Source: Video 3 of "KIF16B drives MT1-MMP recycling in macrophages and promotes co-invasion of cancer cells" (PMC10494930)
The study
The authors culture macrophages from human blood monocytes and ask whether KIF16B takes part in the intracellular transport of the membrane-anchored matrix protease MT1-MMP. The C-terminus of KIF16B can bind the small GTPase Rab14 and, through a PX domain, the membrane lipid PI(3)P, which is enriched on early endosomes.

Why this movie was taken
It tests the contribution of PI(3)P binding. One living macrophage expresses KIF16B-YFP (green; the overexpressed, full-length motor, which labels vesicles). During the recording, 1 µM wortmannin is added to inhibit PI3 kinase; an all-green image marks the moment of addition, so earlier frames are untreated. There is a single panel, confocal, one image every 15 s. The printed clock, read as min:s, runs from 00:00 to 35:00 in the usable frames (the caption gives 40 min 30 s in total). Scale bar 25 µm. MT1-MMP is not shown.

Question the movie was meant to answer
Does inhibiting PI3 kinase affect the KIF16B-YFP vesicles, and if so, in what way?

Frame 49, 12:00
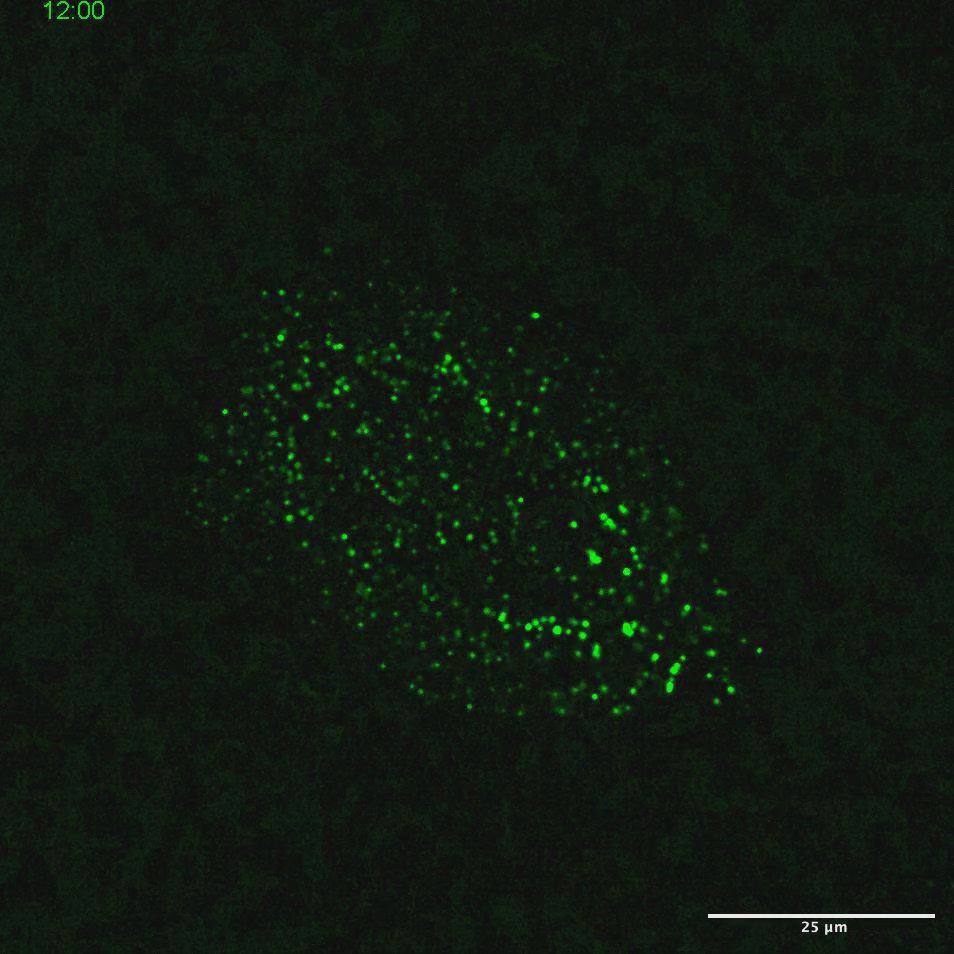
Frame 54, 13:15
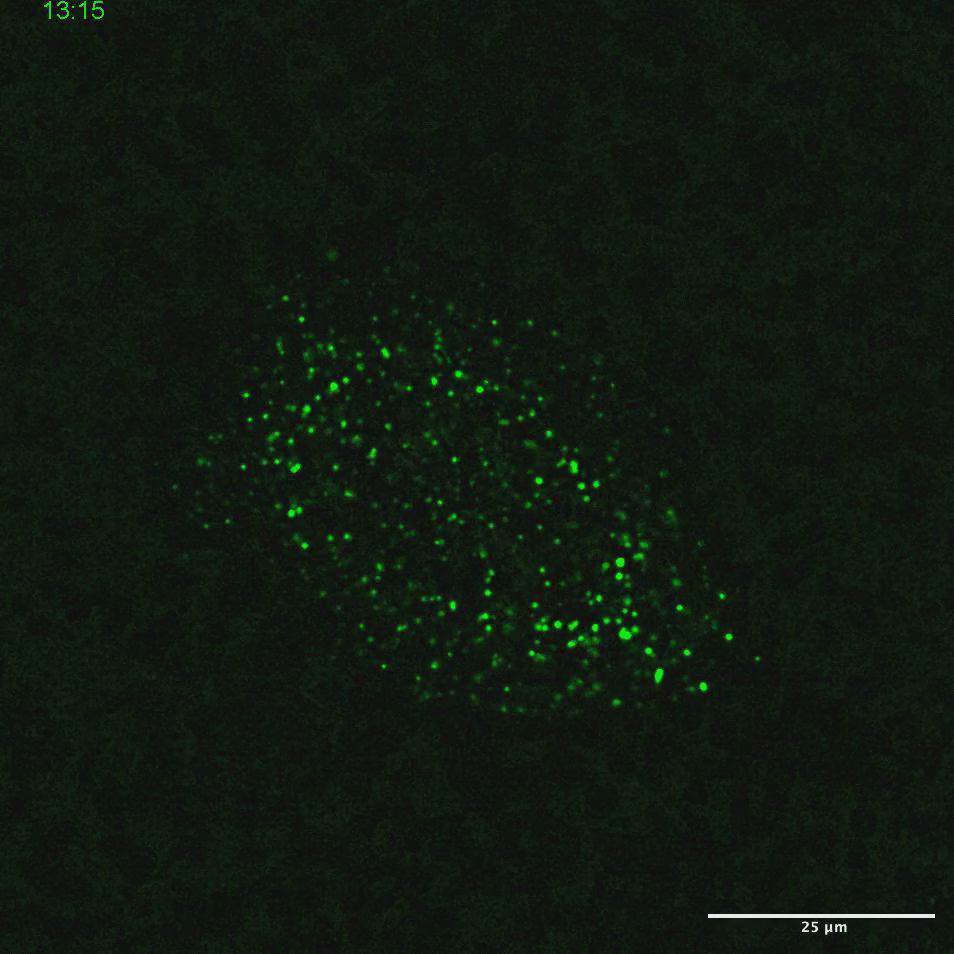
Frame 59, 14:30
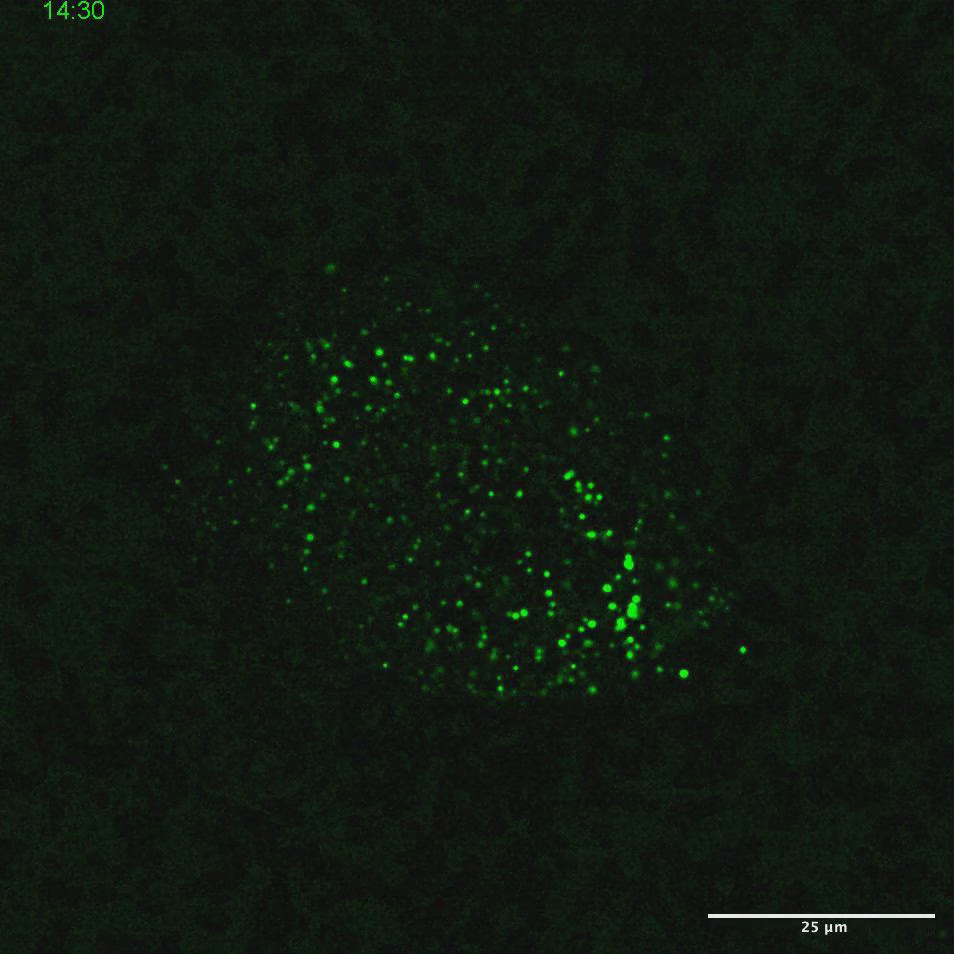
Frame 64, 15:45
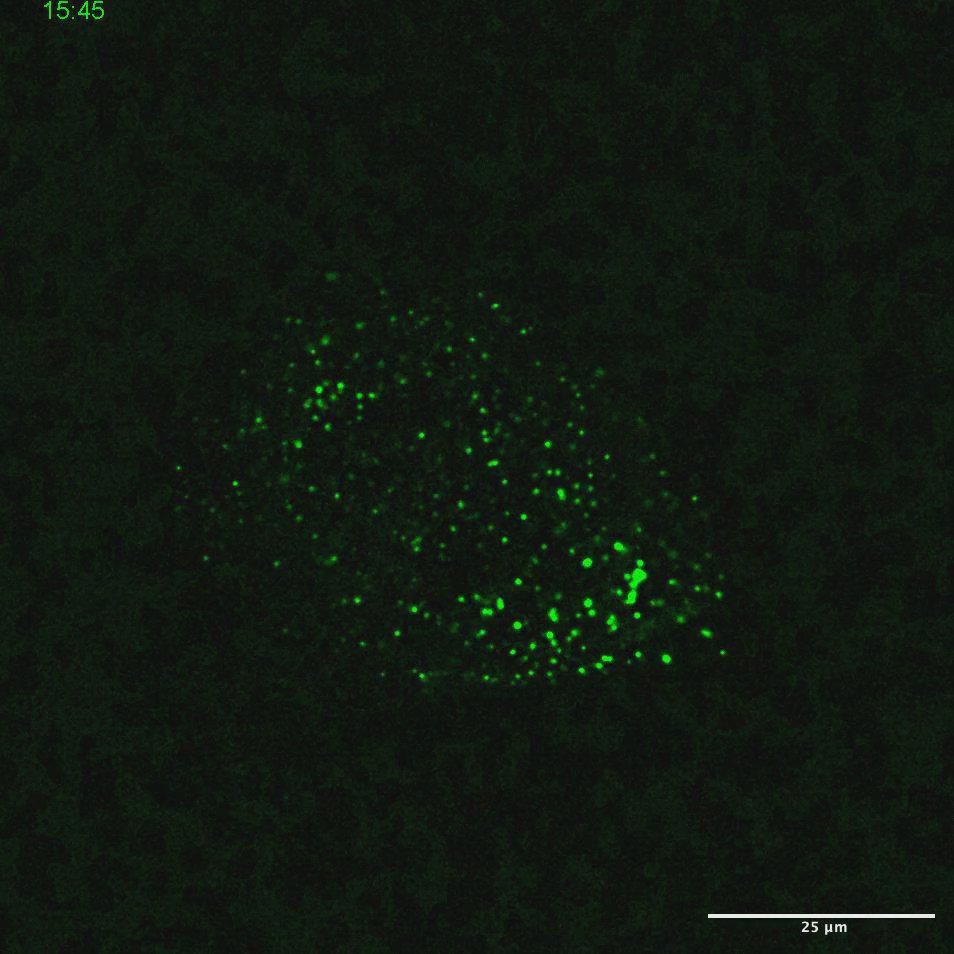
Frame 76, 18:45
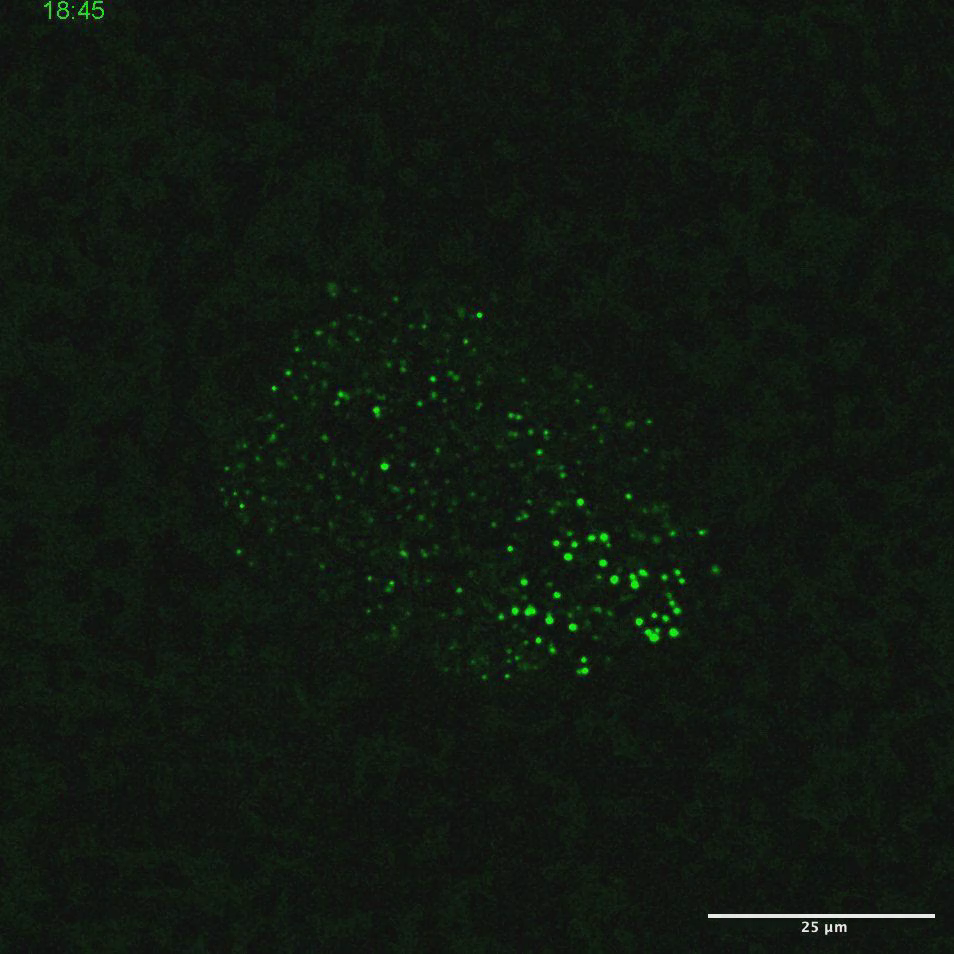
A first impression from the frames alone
KIF16B-YFP vesicles fall to about half after wortmannin, then plateau, with no visible rise in cytosolic signal. Frames: about 440 puncta at 12:00, 390 at 13:15, 300 at 15:45 and about 225 by 20:00, then 230 to 240 to the end. Summed vesicle signal also falls by nearly half and the survivors stay sharp, so fusion alone does not explain it. Knowledge: wortmannin blocks Vps34, and the KIF16B PX domain binds PI(3)P. Inference: one motor pool may need PI(3)P while another is held by Rab14, residual lipid or other contacts. The missing haze is the unexplained part: freed motor may be degraded, spread out of the plane or bound elsewhere, or whole vesicles may have left the plane. Bleaching, cell rounding and the lack of a vehicle control limit the claim.

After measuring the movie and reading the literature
Drug halves motor-labelled vesicles in ten minutes
In the one macrophage filmed, the number of KIF16B-labelled vesicles seen in a single optical slice falls by about 45% within ten minutes of wortmannin and then stays level; the paper already reports such a loss, and in this movie some of it may come from the cell pulling in or the slice shifting.

What cannot be tested comes first. This is one cell, one movie and one drug addition, with no vehicle movie, z-stack or second marker. The fall can be measured; its cause in this cell cannot.

KIF16B is a kinesin that can hold on to endosomes through a PX domain, which binds the lipid PI(3)P. Wortmannin blocks production of that lipid, so a motor held this way should leave its vesicles. The first reader saw vesicles fall to about half, then level off, without a brighter cytosol.

The fall is real in the pixels. Counts were nearly flat before drug (442 per frame), held for about two minutes after addition, fell with a time constant near three minutes, and settled at 252, or 55%. Bleaching is a poor explanation: before the drug, vesicle signal fell 3.5% per minute while the number hardly changed. One detail was wrong: faint vesicles do not go first. The brightness classes fall alike and the brightest persist.

How much is motor release? The area occupied by vesicles shrinks 27% and their density falls 25%. Interior discs of constant area still lose 32-44%, and the vesicles stay sharp, so edge retraction or defocus is not the whole cause. Against release, the centre loses most and a void opens there, as if the nucleus had entered the slice. The jump across the addition and the late rise in signal also point to plane or shape change.

The missing haze holds as a measurement: one added grey level would be read, whereas full in-plane release should add perhaps two to five (a check and inference). Dilution in a thicker cell, bleaching, loss from the plane and video black level remain as ordinary causes.

The paper already reports the main result, with DMSO controls and three donors: about 77% fewer vesicles and dispersal of a PI(3)P probe. It proposes that Rab14 holds the survivors. Its own knockdown weakens that idea: 27.8 vesicles remain without Rab14 against 17.8 with it. The nearest outside paper strips EEA1 from endosomes in a fast and a slow pool at a similar pace, without degradation.

Two differences from the paper: survivors here are neither larger, by a measure that detects a doubling, nor gathered centrally. The paper fixed cells after one hour, so time may explain this.

My verdict: a sound observation in one cell, mostly expected and already published. What holds the surviving motor remains open, and this movie cannot answer it.

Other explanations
1. Cell rounding or plane shift moves whole vesicles out of the slice: about 20% as main cause, likely a contributor. FOR: hull -27%, late central void, greatest loss at the centre, all brightness classes lost alike, no haze, late partial recovery of signal, jump at the addition. AGAINST: puncta stay sharp; loss also in the larger interior discs; DMSO-controlled fixed cells lose vesicles too. Deciding test, z-stack with vehicle: cannot be run.
2. Bleaching: under 5% as main cause. FOR: vesicle signal fell 3.5%/min before drug. AGAINST: count stayed flat then; plateau and late rise; uniform dimming does not fit.
3. Fusion: under 5%. AGAINST: summed signal falls with count and survivors are not larger, by a measure that detects a doubling; the authors saw no extra fusion.
4. Rapid degradation of freed motor: under 5%. Untested here; displaced EEA1 is not degraded over 12 h in another system.
5. For the missing haze: black level and compression, dilution in a thicker cell, prior bleaching. The fixed wortmannin cell in Fig 3M shows, by eye, a faint diffuse interior that its DMSO partner lacks (1 image pair, contrast unknown).

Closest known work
Nearest: PMC10494930 (source, opened): same drug, construct and cells; endpoint counts with controls instead of a live course. Left as new: only the time course and plateau in one cell, and the lack of enlargement in it.
PMC8946653 (opened): VPS34-IN1 removes EEA1 in a fast and a slow pool, Hrs stays, SNX1/SNX3 detach, EEA1 not degraded; same logic and similar pace, different proteins, cells and inhibitor.
PMC8353518 (passages opened): the KIF16B tail needs its PX domain and L1197 for vesicle binding in neurons; genetic, no drug.
PMC13070254 (passages opened): fly homologue Klp98A recruited to Rab4 vesicles by Vps34/PI(3)P in neurons; recruitment and not release.
Hoepfner 2005, Blatner 2007 and Ueno 2011 were met only as citations and not read.

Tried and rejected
Faint-first loss: rejected, classes fall alike and the brightest persist. Uniform dimming: rejected. Bleaching as main cause: rejected on flat pre-drug counts and late rise. Edge retraction as the whole cause: rejected, interior discs lose 32-44%. Defocus: not supported, sharpness does not fall. Enlargement: not found, with a working size control. Spliced or repeated frames: none except three green ones. Persistence of bright puncta between frames (0.78-0.82) did not change and cannot identify single loss events at 15 s intervals. DoG threshold 4 is noise-dominated and not used. Haze measured in two ways, neither rises.

